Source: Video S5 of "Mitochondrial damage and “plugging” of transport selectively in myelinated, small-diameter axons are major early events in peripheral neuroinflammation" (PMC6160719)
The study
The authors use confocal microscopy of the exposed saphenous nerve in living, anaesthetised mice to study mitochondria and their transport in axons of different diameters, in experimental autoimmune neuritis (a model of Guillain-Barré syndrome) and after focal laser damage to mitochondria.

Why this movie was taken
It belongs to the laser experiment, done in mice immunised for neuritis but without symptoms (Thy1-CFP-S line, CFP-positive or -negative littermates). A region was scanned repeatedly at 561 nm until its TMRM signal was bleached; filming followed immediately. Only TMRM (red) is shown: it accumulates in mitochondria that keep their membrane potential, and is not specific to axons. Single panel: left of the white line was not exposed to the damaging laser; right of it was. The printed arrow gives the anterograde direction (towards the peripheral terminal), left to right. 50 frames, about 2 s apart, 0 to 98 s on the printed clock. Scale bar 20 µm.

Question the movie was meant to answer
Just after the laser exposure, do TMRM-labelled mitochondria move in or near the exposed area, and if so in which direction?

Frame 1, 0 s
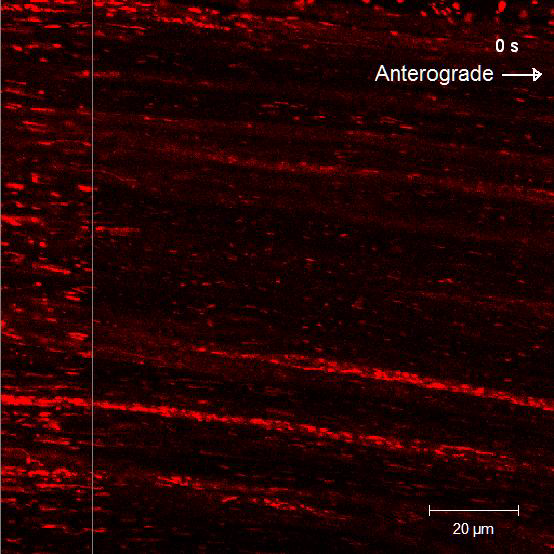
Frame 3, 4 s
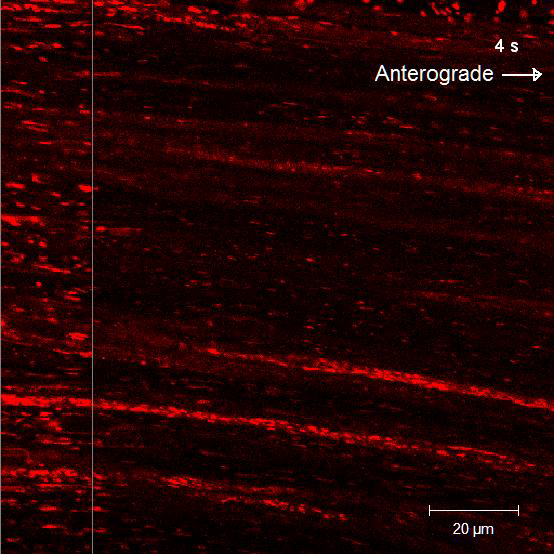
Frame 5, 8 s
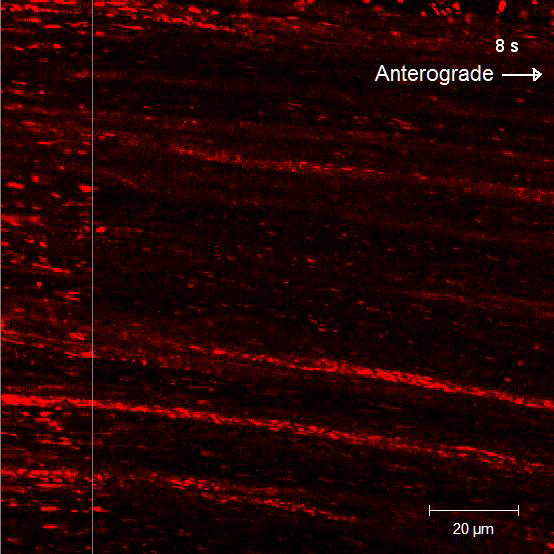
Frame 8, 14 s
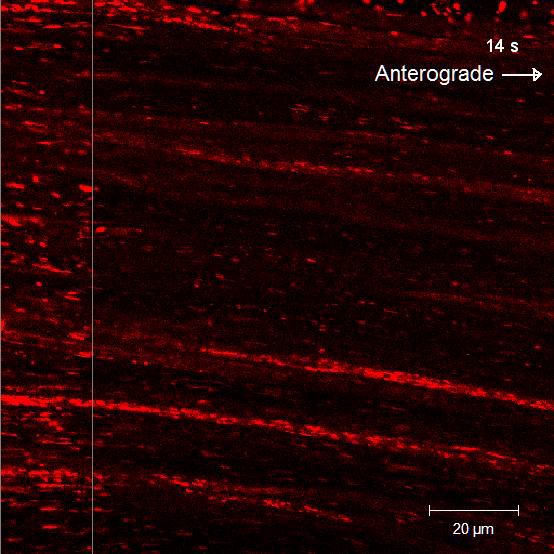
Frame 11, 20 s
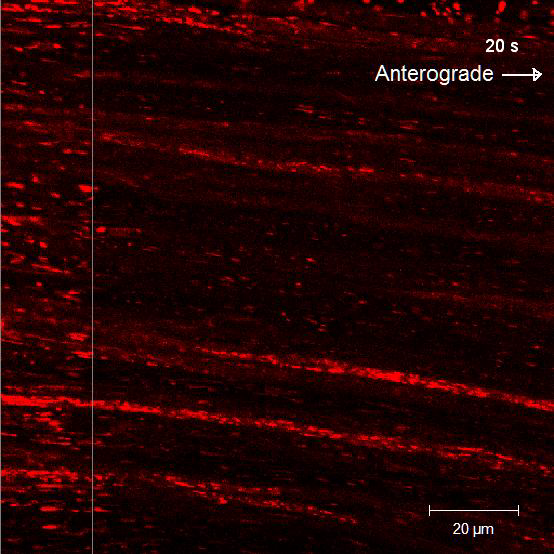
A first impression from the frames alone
Charged mitochondria travel almost only anterogradely. Seen: organelles followed over many scans run toward the terminal, pausing and restarting past docked neighbours. The only retrograde hint is an ambiguous 2 µm step in the upper bright profile near 52 s. Known: mitochondria move both ways in axons, with kinesin outward and dynein inward. Inference: organelles returning from the exposed stretch may be invisible because they lost TMRM. Alternatively, damage may recruit outward transport or suppress dynein runs. The bias also appears proximal to the line, as expected if returning organelles come from the damaged stretch.

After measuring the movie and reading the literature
Charged mitochondria in bleached nerve run mostly outward
After part of a mouse nerve was laser-bleached, 96-99% of the tracked runs of still-glowing mitochondria there went toward the nerve ending, a bias the authors already state in the caption of this movie.

Mitochondria in sensory axons travel both ways, but in this nerve outward traffic normally wins. The question is whether the near one-way traffic in the laser-bleached field is real and whether it says anything new. The tests that would settle its cause (the same field before exposure, a sham scan, a label independent of potential) are not available, so the cause stays untested.

The bias is real in the exposed area of this one field. The movie does not drift, and kymographs show track after track sloping toward the terminal, with pauses and restarts. Of 546 tracked segments 20 went back; of 269 under a strict filter, 2. Mirroring or reversing the movie inverted the result and shuffling abolished it. Artificial spots added in either direction were recovered equally well. Fourier analysis gave a weaker bias, with retrograde shares of 15-40% by path.

Two parts of the first reading need correction. Retrograde travel is not limited to an ambiguous 2 µm step: in a thin fibre above the upper bright profile, two organelles run back about 7 µm each, one followed in raw crops. And the bias left of the line is only suggestive: strict tracking gives 33 to 2, but loose tracking gives 87 to 28, within its shuffle floor, in a strip 20 µm wide.

The likeliest explanation is ordinary. The paper reports four or five outward movers per returning one before any laser, and Fig. 3 shows outward traffic rising proximal to the bleach while return traffic is unchanged. Returning organelles start mostly in the bleached stretch, where discharged mitochondria stay put. Against this, the retrograde share is lower than those numbers predict, and charged movers already fill the exposed area at time 0, so invisibility is not a full account. Local suppression of retrograde runs is neither shown nor excluded; unchanged return counts on both flanks argue against a wide effect. Movies S3 and S4 are weak controls, near the tracker's noise floor and from sick animals.

The finding is in the paper. The caption of this movie says that movement into the exposed area is overwhelmingly biased in favour of anterograde transport, and the Results cite the movie for it. The nearest other paper opened reports unbalanced outward traffic in the same nerve during high-frequency impulses. What remains is a count within the bleached region, which the paper does not plot, without a before-exposure control. I score it low.

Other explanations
1. Invisibility alone (normal retrograde flow, uncharged), about 12%. For: TMRM only; returning organelles arise in the bleached stretch. Against: the paper finds CFP+ TMRM- fragments stationary for at least 2.5 h, and many charged movers are already deep in the exposed area.
2. Local suppression of retrograde runs inside the exposed stretch, about 10%. For: share below the 10-20% expected, at all distances. Against: retrograde counts on both flanks unchanged; clear retrograde runs persist; no before-exposure movie.
3. Fibre-class selection (slender bright profiles differ from the published myelinated axons), about 6%. Not testable without IB4 or CFP.
4. Drift or tracking artefact, about 2%. Against: drift at most 0.1 px, mirror, reversal and shuffle tests, equal recovery of injected spots.

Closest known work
PMC6160719 (source, opened, passages on laser results, discussion, methods and captions): same movie, same statement; it gives no direction count for the exposed field.
PMC3876979 (opened, passages): mouse saphenous nerve in vivo with TMRM; 50 Hz impulses raise anterograde traffic selectively and retrograde does not balance it; sham speed 0.32 µm/s; no potential difference between directions. Same nerve, dye and resting speed; the trigger is impulses, not laser damage.
PMC7896009, PMC4865487, PMC7116510 (search listings only, not opened): retrograde mitochondrial transport, axonal transport dynamics and peripheral-nerve methods in other settings.
Left as new: only the number for the exposed field.

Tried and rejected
S3 and S4 as a quantitative baseline: retrograde counts near the shuffle floor, and symptomatic animals. Left v right: the strict shares do not differ clearly (2/35 v 2/269, p = 0.067, few events), the loose left count is within the shuffle floor. Distance trend: none shown (p = 0.26). Dimness of retrograde movers: 34.7 v 42.6 loosely, 49.3 v 44.7 strictly, the two disagree and the strict one rests on 2 tracks.

